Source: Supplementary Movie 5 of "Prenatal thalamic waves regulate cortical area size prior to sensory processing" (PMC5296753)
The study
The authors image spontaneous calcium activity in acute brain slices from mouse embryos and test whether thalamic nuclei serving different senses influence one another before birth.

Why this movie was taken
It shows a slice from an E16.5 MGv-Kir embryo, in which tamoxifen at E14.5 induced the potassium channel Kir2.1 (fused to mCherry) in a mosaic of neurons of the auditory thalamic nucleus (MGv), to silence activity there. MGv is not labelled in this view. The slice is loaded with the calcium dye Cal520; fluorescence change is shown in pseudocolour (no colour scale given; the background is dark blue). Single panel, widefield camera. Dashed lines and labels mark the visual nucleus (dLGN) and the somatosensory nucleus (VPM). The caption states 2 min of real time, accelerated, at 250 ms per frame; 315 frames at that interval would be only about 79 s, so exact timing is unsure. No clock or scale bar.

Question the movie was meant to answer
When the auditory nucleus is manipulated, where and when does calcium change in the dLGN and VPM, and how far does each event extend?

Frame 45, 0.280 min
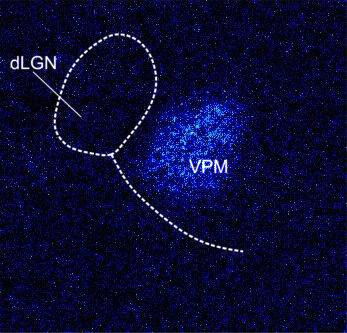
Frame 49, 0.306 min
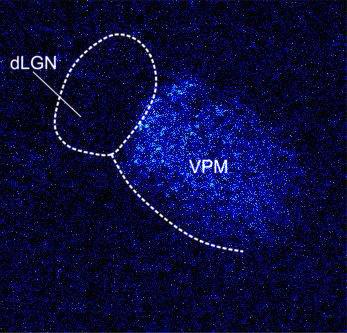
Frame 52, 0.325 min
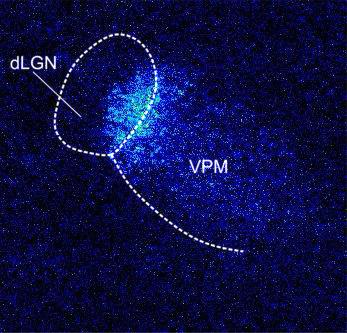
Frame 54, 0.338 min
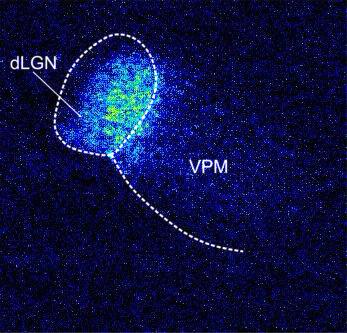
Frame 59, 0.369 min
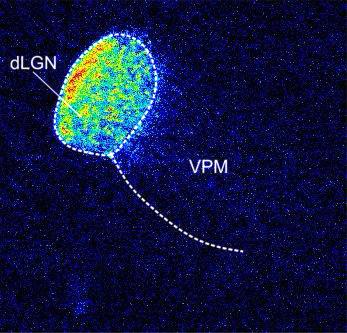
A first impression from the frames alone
Crossing follows signal strength at the border rather than the arrival of a wave or the rest interval. Frames: several VPM waves reach or approach the dLGN border (frames 49, 96, 141, 181, 288), but only the first, clearly the strongest beside the border, crosses. Later waves fail after much longer dLGN rest, so simple refractoriness is a poor fit. Inference: the border may be a thresholded gate set by how many VPM cells fire together beside it. With one success, this is a correlation. A one-off change in dLGN excitability, or rundown after its large event, could give the same pattern.

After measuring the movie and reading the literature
Most thalamic waves fade before the visual border
In one embryonic mouse brain slice, one of six calcium waves entered the visual nucleus while four of the other five faded just short of its border; the film appears to be joined from five clips, so it cannot show whether signal strength or rest time decides which waves cross.

The claim cannot be tested with this movie: 1 of 6 waves crosses, and the film is most likely five joined clips. A held-out test of the static background finds four outlying single-frame steps, at 112, 163, 204 and 255 (scores 8.4-33.8; next 4.2), giving segments of 111, 51, 41, 51 and 61 frames. Waves 3-6 each sit in their own segment, so the 'much longer rest' used against refractoriness was never seen. Only wave 2 has a known delay, 42 frames, while dLGN was still decaying.

The brightness difference is partly real. Wave 1's raw border peak (54 units against 2.7-7.7) follows dLGN's own signal and may include blurred light. Before dLGN lights, wave 1 reaches 12.3 and the others about 4.0, 8.1, 2.8, 4.0 and 3.2; the order holds in five strip positions. Against a clear lead, dividing by each wave's VPM peak leaves 0.46 for wave 1 and 0.39 for wave 3, and one frame earlier wave 1 (9.5) was close to wave 3's maximum. Wave 1 was still rising, so its value is a minimum.

The waves do not all arrive. Four of five failing fronts stop about 10-18 pixels short at all six thresholds; wave 3 comes within 3-4 pixels, late, and still fails. For those four, a dim border mostly means that the wave did not get there. I give this account 0.5, for this slice only. Why the waves stop is untested. Wave 3 speaks against it, as do the published embBE contour that runs along the dLGN border and one MGvKir contour that extends towards dLGN. A strength threshold stays possible at 0.2.

Other movies give no comparison: 6 of 6 full VPM waves facing dLGN cross. Two in Movie 6 are about 32 frames apart, so short rest does not always block crossing. Published whole-VPM traces disagree: in MGvKir 4 of 4 restricted peaks are lower than both crossing peaks, 3 of them before any crossing; in embBE 1 of 2 restricted peaks exceeds 2 of 3 crossing peaks.

The paper already reports crossing and restricted waves for this very movie (Supplementary Figs 4, 5), and a referee asked what sets the border. Partial crossing linked to local excitability is known in embryonic brainstem (PMC5209361). What remains is a small measurement in one slice and a warning that the movie's timing is not continuous.

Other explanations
1. Thresholded gate set by VPM activity at the border (the reader's claim). For: wave 1 leads in 1 of 1 crossing against 5 failures; wave 3 arrives weaker and fails; in the Fig. 4b MGvKir trace 4 of 4 restricted VPM peaks are below both crossing peaks (about 0.8-0.97, by eye); Fig. 4e contours stop at the border. Against: normalised lead over wave 3 only 1.2x; in Fig. 4e embBE 1 of 2 restricted VPM peaks exceeds 2 of 3 crossing peaks and the other about equals one of them (whole VPM, not the strip). Probability 0.2.

2. dLGN refractoriness. For: wave 2 follows wave 1 by 42 frames while dLGN is still decaying; Fig. 4e has a restricted wave about 19 s after a crossing one. Against: Movie 6 has two crossings about 32 frames apart; in Fig. 4b 3 of 4 restricted waves precede any crossing. As sole cause 0.05; for wave 2 alone about 0.3.

3. Rundown or changed slice state between clips. For: waves 3, 4 and 6 have lower core peaks. Against: wave 5 core equals wave 2; true clip order is unknown; Fig. 4b crossings also follow restricted waves. Probability 0.15.

4. Origin near the border. For: wave 1 starts about 30 px away, most others 46-94. Against: a wave 5 focus starts about 24 px away and fails; Movie 6 waves start far away and cross. Probability 0.05.

5. Display scaling per clip: cannot be excluded; ratios keep the order but narrow the gap. Probability that it creates the whole difference: 0.05.

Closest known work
PMC5296753 (source, opened): reports crossing and VPM-restricted waves; gives no per-wave predictor of crossing. PMC5209361 (opened, passages): embryonic mouse brainstem waves, of which only some cross into midbrain at E11.5; crossing rises as isthmus cells gain T-type calcium channels and lateral spread is lost as a K channel appears. Same: partial crossing of a region border linked to local excitability; differs: brainstem, developmental change. What is left as new: only the per-wave stopping distances and pre-crossing strip values in this one slice, and the evidence that the movie is spliced. PMC4256014 and PMC9988258 (search abstracts only, not opened): retinal wave boundaries and embryonic retinal waves; leads only.

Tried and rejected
Raw strip peaks (about 7x gap): rejected, taken after dLGN lights. Rest interval: rejected, film spliced. Single threshold for stopping distance: replaced by six. Single strip: replaced by five. Movie 6 amplitudes: not used, bright and uncalibrated, and all cross. Movie 6 cluster: not a wave. The same background test on Movie 6 also gives steps near frames 267 and 285 with no wave there, unexplained; they fall outside the 141-183 pair of crossings. An earlier, simpler splice score also flagged frame 55 (2.8 MAD, near 112 and 255); the held-out test separates it (4.2 vs 8.4 or more). Published trace heights read by eye from low-resolution crops. Steps could be refocus or illumination changes; segment lengths and one later wave per segment favour joins.

